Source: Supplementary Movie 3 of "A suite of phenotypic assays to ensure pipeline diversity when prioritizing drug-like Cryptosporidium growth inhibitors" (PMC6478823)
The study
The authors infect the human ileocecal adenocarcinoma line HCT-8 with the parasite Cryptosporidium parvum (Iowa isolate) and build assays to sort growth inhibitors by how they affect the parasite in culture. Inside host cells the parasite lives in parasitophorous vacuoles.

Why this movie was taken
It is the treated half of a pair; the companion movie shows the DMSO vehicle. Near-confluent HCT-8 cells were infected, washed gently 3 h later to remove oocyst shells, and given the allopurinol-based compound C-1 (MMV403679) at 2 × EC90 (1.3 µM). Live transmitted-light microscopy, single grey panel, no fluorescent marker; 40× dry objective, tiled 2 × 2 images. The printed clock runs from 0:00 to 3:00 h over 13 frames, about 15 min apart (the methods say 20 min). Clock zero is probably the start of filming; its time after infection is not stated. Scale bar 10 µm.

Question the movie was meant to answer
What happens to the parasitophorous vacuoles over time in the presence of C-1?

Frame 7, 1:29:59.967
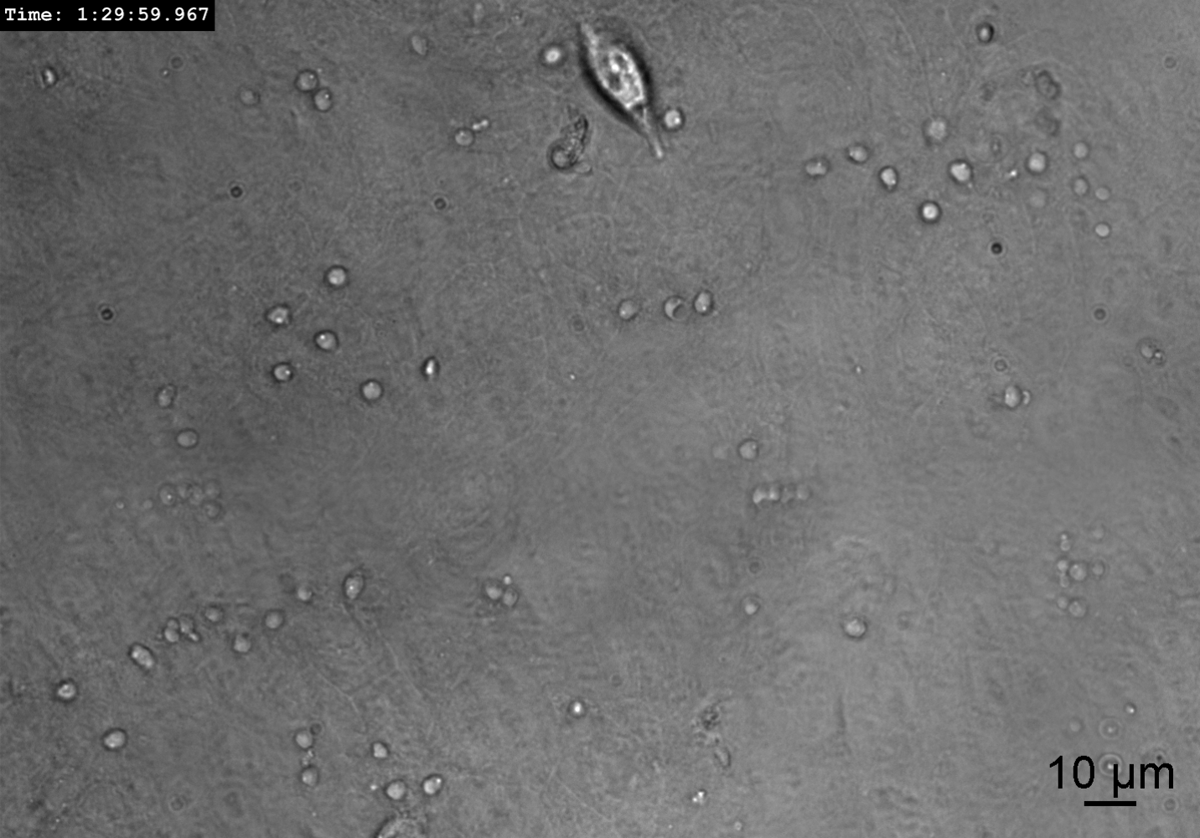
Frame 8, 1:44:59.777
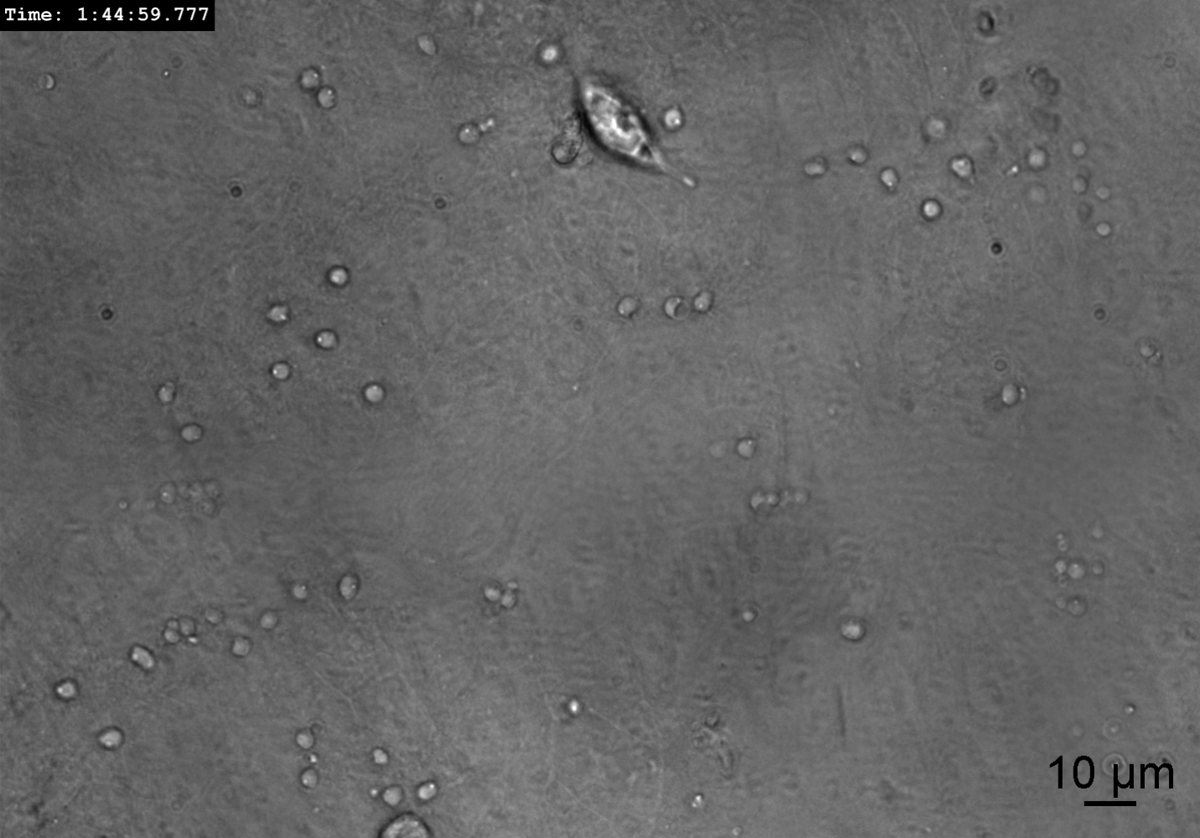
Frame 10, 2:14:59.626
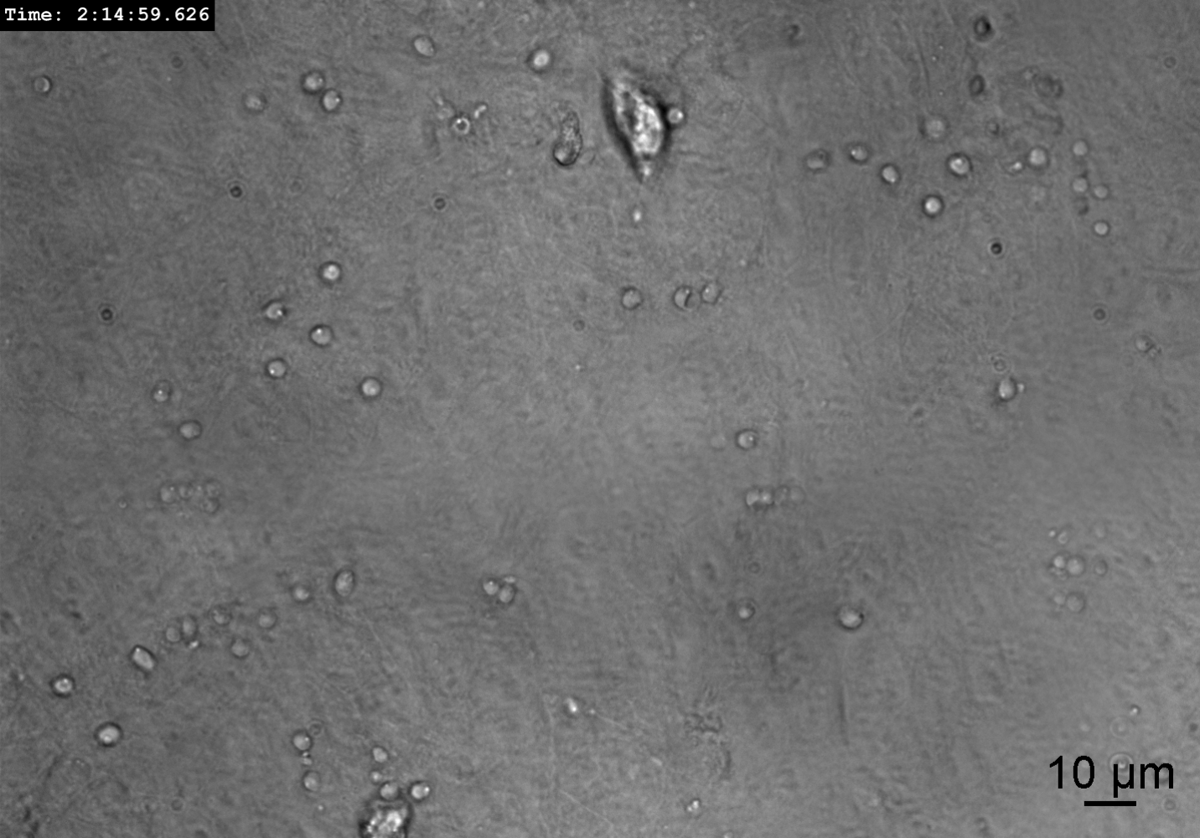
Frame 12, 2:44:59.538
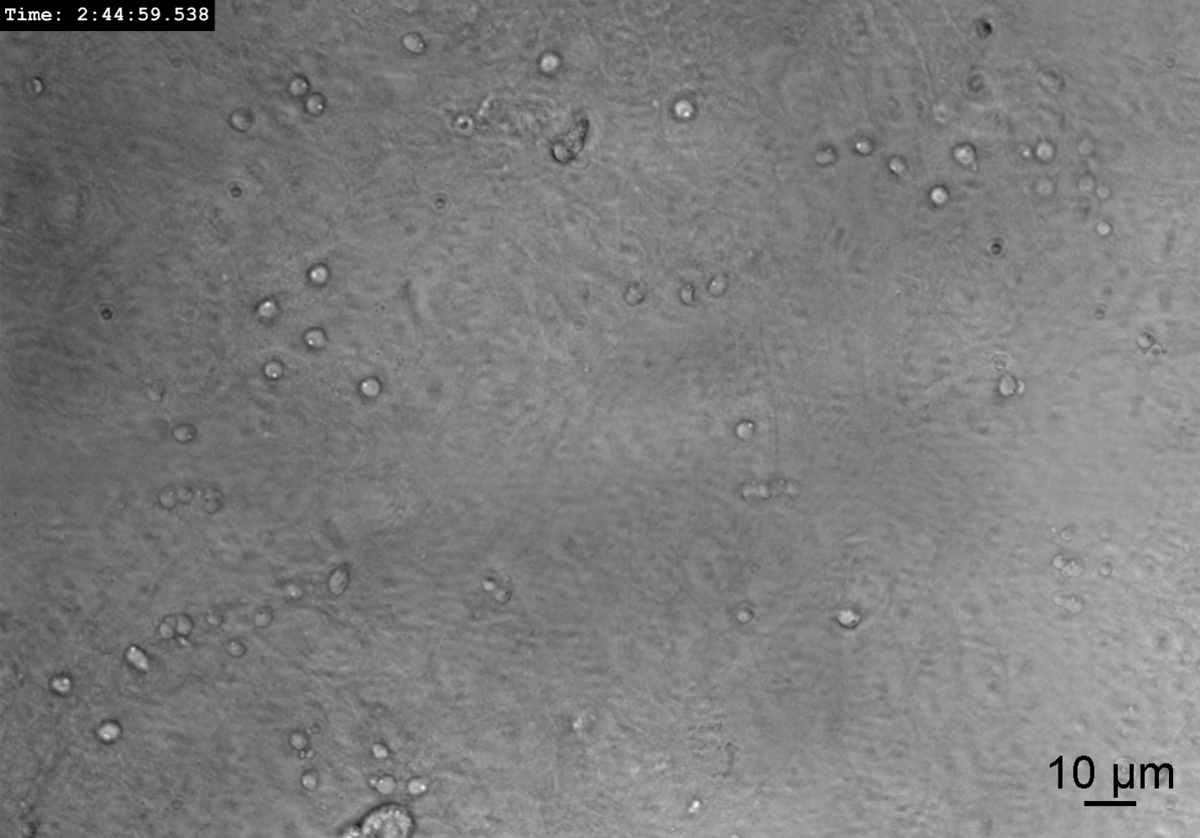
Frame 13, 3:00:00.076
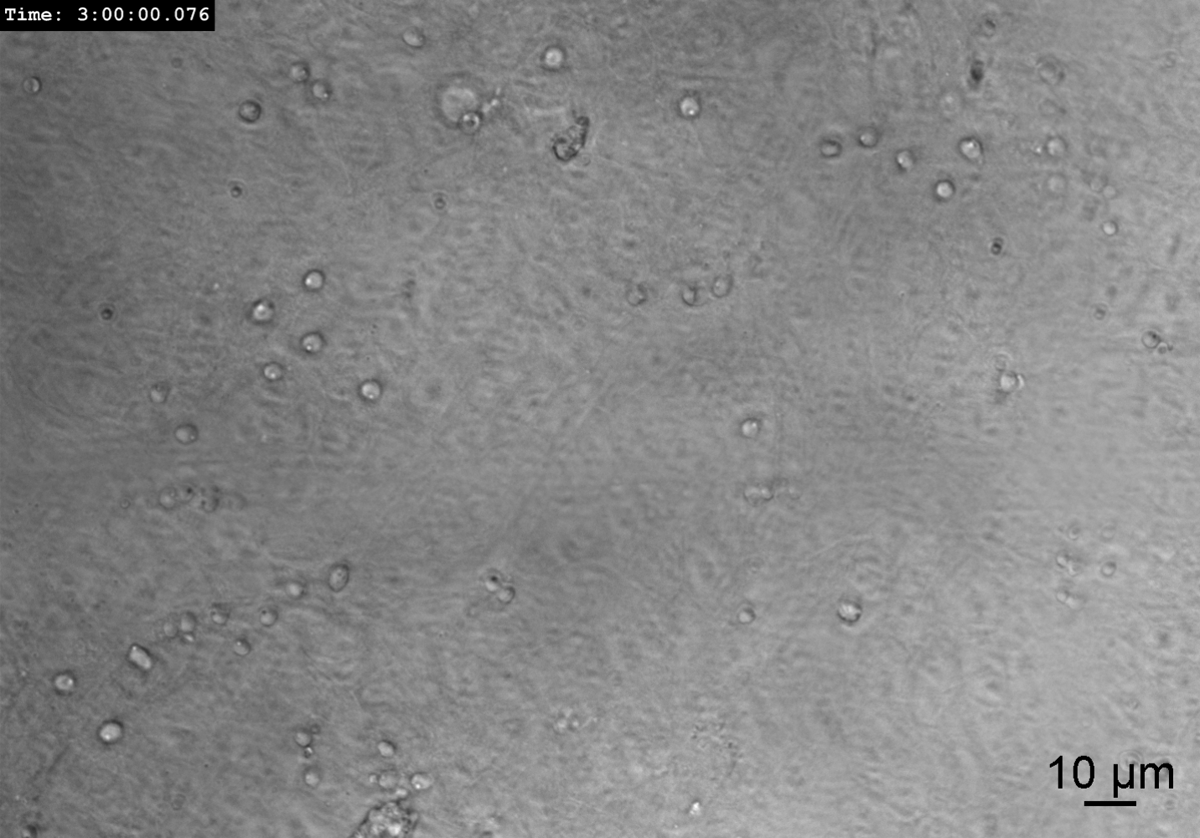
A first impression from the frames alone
A clear swelling appears beside the altered parasite within one interval. Seen: a clear round body about 7–8 µm across is absent at 2:45 and present at 3:00. The vacuole remains beside it and no crescent-shaped zoites are visible. It is smaller than the 12–14 µm swellings recorded for DMSO, which replaced their vacuoles. Inference: it may be a host bleb caused by a dying parasite, or the start of a late egress that C-1 did not fully block. It is in the last frame, so its fate is unknown, and the second reading would soften the egress-block conclusion.

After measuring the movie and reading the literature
A clear bubble appears beside one altered parasite
In the last picture of a drug-treated culture, one clear bubble about 7 to 8 micrometres wide touches a parasite that had changed its look about an hour earlier; three similar one-frame bubbles appear in the untreated culture without replacing a parasite, so it is more likely an ordinary host-cell bleb than an escape, though its membrane was never labelled.

What cannot be tested comes first: there is no membrane label, no death dye and no frame after this one, so the identity, cause and fate of the body are open.

The body itself is real. In the last frame of the C-1 movie one clear, dark-rimmed disc, 6.7 µm across at its edge and 8.6 µm at its rim, touches one vacuole near the top of the field. The site was empty in frames 1-11 and slightly brighter, without outline, in frame 12. The vacuole remains and no zoites are seen.

That vacuole had already changed. Its bright centre turned dark between 1:45 and 2:15, while none of eleven other tracked vacuoles switched in a sustained way. It is tempting to link the two events, but this is 1 vacuole. A second vacuole with a dark hole kept it through the whole movie without any clear body beside it.

The DMSO movie weakens the idea of a special event. Three clear bodies there last a single frame and replace no vacuole; a fourth does replace one. The three are 7.8, 11.0 and 11.8 µm, with similar contrast. Only one is clear of every bright spot within 12 µm; one has a small vacuole just outside it and one a granule on its rim. So such bodies do not need the drug or a visibly altered vacuole, but an infected host is not ruled out. A fourth vacuole-free candidate failed a recheck and was dropped.

Late egress is the less likely reading. In Movie 1 the meront is gone and zoites are out in the first frame with the clear body (1 of 1). Here the vacuole stays, and C-1 had cut parasite DNA labelling by about 91%. Yet a 15 min interval can miss zoites, and a faint streaky patch in frame 10 is unexplained. This event neither supports nor softens the paper's conclusion.

I favour a bleb of a stressed host cell, about 60%, as blebbing with swelling is known in oncosis. A drifting vesicle is the main rival, about 25%, because one frame cannot show attachment.

The paper does not mention it. The Fig. 4b crop leaves out this place and stops one frame earlier; Fig. 4a shows a clear body at true egress without comment. Fig. 4c already plots a fall in treated parasites by 15 h. The nearest live-imaging study warns that egress and host lysis look alike when parasite fluorescence is lost. My searches found no report of a bleb at a drug-arrested Cryptosporidium, but one frame is too little to claim it.

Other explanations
(1) Drifting vesicle or floating rounded cell: about 25%. For: one frame only; the three DMSO bodies also last one frame; a spindle cell passes in frames 4-10. Against: contact with the ringed vacuole and a rim visible at the same focus. Cannot be excluded without a next frame. (2) Late or partial egress: about 12%. For: timing, normal egress 12-18 h and filming labelled from 12 h; Movie 1 egress leaves a clear expanding body; one DMSO body replaces a vacuole; a 15 min interval can miss zoites, and the frame 10 streaks are unexplained. Against: in Movie 1 the meront is gone and zoites are seen in the first frame with the body (1 of 1), whereas here the vacuole stays; C-1 cut EdU labelling by about 91%, though that assay was at EC90 and its replicates spread. Rings with a dot also sit beside the egressing meront in Movie 1 throughout, so a ring next to a clear body does not identify egress. (3) Focus, tiling or display artefact: about 3%; neighbours are unchanged.

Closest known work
Nearest: PMC6478823 (source, opened), clear body at true egress in Fig. 4a and Movie 1; there zoites are out and the meront is gone. What is left as new is one clear body beside a persisting, altered vacuole under C-1. PMC9015140 (opened, passages): live C. parvum in HCT-8; says loss of fluorescence at egress cannot be told from host death or lysis; no drug, no bleb in passages read. PMC7262579 (opened, passages): PKG silencing retains parasites in HCT-8; fixed cells, no swelling found. PMC11486740 (opened, passages): drugs, egress and host viability in HCT-8 by qPCR; no bleb found. PMC11322923 (opened, passages): swelling and blebbing in oncosis of cancer cells; same kind of shape change, other trigger. PMC3164640 (search abstract only): Plasmodium merosomes, vesicles filled with merozoites, unlike this clear body.

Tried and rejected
Defocus as cause: rejected. Specific to C-1: rejected, DMSO has them. The first reader's contrast with DMSO (12-14 µm, replacing vacuoles): only partly right, since three of four clean DMSO bodies replace nothing and one is 7.8 µm; the other three are larger than the C-1 body. A fourth vacuole-free DMSO candidate, (812,268), was dropped on rechecking: it is a diffuse patch in frames 5-8 followed by a granular cluster in frame 9. My earlier wording that the DMSO bodies lie away from any vacuole was too strong and is narrowed to "replace no vacuole". Second C-1 filter hit at (484,393) is texture. Raw filter counts include debris and are not used as a bleb rate. Equal frequency in C-1 and DMSO, or in uninfected cells, cannot be tested with one field each and no uninfected movie.

